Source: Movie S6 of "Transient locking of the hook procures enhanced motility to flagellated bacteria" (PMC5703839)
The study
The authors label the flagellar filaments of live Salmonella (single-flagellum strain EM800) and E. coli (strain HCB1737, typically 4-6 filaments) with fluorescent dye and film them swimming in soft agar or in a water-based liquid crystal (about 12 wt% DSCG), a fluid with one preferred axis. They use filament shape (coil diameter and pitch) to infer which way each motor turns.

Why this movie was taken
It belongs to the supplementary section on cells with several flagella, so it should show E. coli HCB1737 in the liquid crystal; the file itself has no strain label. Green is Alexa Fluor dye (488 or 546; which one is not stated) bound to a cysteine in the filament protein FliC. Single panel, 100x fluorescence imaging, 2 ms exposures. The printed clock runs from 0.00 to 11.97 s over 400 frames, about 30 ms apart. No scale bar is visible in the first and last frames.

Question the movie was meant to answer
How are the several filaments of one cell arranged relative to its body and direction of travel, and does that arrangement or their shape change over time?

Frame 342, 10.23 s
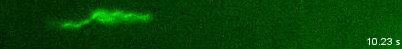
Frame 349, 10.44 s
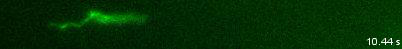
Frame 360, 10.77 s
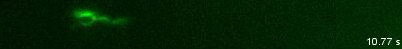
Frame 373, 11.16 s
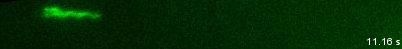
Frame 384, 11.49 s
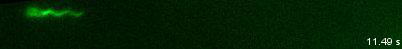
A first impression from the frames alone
A leading filament folds back over the body and the cell becomes one-ended without reversing or tumbling. Seen: the forward strand is present from the first frame. Its tip stops advancing by about 10.44 s and then lies farther back at 10.59 s. By 10.77 s no forward strand remains and a loop encloses a dark oval, probably the body. From 10.92 s the cell is a compact runner with one tail, still travelling the same way. Known: bundles usually reorganise after motor reversal, but models predict that counterclockwise filaments on soft hooks can fold rearward without one. Inference: in a liquid crystal the two-ended state may be metastable, held for over 10 s by the medium's resistance to bending and lost by buckling. That would let a cell gather all its filaments behind it without a switch event. A motor reversal is not excluded.

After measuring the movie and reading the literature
Front flagellum flips behind a still-swimming bacterium
In one filmed bacterium, a flagellum that had stuck out in front for ten seconds swept behind the body without the cell turning round, and the cell then swam about twice as fast; the authors themselves picture this event and explain it as driven by flow and thrust rather than by a motor switch.

One cell swims left with most of its flagella behind and a single strand in front. For ten seconds that arrangement holds. The front tip then almost stops (x = 59-61 px in frames 321-335), creeps on, and from frame 351 is pulled back while the rear keeps going forward. The fold starts at the base: a step at the front of the body steepens, the base loops over, and the far end is drawn back still pointing forward. From frame 362 there is one tail, about 60 px of lit length instead of about 110. The cell never reverses, tilts briefly by 11 degrees, realigns, and goes from 23.5 to 51 px/s, easing to 40 by the end. The observation is confirmed, for one event in one cell.

Is it a motor switch? Rotation sense cannot be read at 30 ms per frame, so the direct test is missing. Filament pitch is the paper's stand-in. It stays in the normal range in 13 of 13 frames 343-355, and the same kind of measurement picks up the authors' marked switch in S5A. Frames 321-342 were mostly unreadable and frames 356-358 unreliable, and a short stop of the motor would leave pitch unchanged. The simplest account is that the rear bundle pushes the body past the base of an opposing, still counterclockwise filament, whose own thrust sweeps it back.

The source paper already says this. Supplement S1 and Fig. S2 use this movie at 0, 10.58, 10.78 and 11.88 s, call it a "hydrodynamic" transition without switch or shape change, and give 3 and 8 um/s. Theory of soft hooks folding filaments rearward (PMC6048115) and switch-free relocation in cells lacking cheY (PMC7326100) are also in print. The first reader's extra idea, that the liquid crystal holds the two-ended state until it buckles, is untested; 0 of 4 other cell movies opened show such a fold.

One detail I did not find in the paper: the front strand swings side to side about every 0.8 s, and over the last 2.5 s the swings grow from 5.1 to 16.5 px, against a median of 3.8 px earlier (second measure). This exceeds shuffles and surrogates of the same trace. It resembles the tilt growth predicted for a torque-driven filament on a flexible joint (PMC4686982), but that theory predicts a steady rate and here the last turns slow. It is one case chosen after the fact, and earlier swings of nearly 6 px died out. It is a lead, not a finding.

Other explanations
(1) Brief clockwise switch or pause of the front motor, with or without a locked hook, as in the paper's main finding and S5A or S2A: about 10%. For: 30 ms sampling; the paper's locked-hook flips also happen with an unchanged, non-rotating filament, so normal pitch alone does not exclude a short stop; pitch is unreadable from frame 356. Against: no curly pitch in frames 343-355, and travel never stops. (2) Front filament detaches or leaves focus: about 3%. Against: loop and drawing-back are followed frame by frame. Summed light falls from about 93,000 to 50,000 and partly recovers to 64,000-68,000, which overlap and saturation make undecidable. (3) A second cell: about 2%. Against: a single body-sized gap, and it merges and travels as one. (4) Bending of the filament shaft rather than at the hook: not resolved; the base moves first.

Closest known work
Nearest: PMC5703839 itself (supplement and passages read): same movie, event and mechanism; nothing in the main finding is left as new. PMC6048115 (passages read): theory in which counterclockwise filaments on hooks softer than a threshold all fold behind the cell, which then swims about five times faster; Newtonian fluid, and explicitly not hook buckling. PMC7326100 (passages read): E. coli lacking cheY re-seat filaments without a switch, in normal form, but in jammed, stopped cells and with reversal. PMC4686982 (opened): rotating filaments precess and their tilt grows by thrust and wall interaction; stuck cells, no fold over a body; left as new is only the possible swing growth before a fold in a swimming cell. PMC6126814 (passages read): overlong hooks may buckle and destabilise bundles. PMC12173490 and PMC6158295: abstracts only.

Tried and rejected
Duplicate or spliced frames: none. Tumble or reversal: none. Rear waveform change: smoothed rms falls from about 0.6 to 0.4 px and width rises from about 2.4 to 3.0 px in frames 343-357, too blurred to call a shape change, so a change in the rear bundle is not excluded. Brightness as a filament count: rejected (saturation, overlap). S5A as control for swing growth: too few swings before its switch, and its front strand was spoiled by the icon. The rank test of late versus early swings is not relied on (serial data, post hoc split); shuffles and surrogates replace it but share the post hoc window.

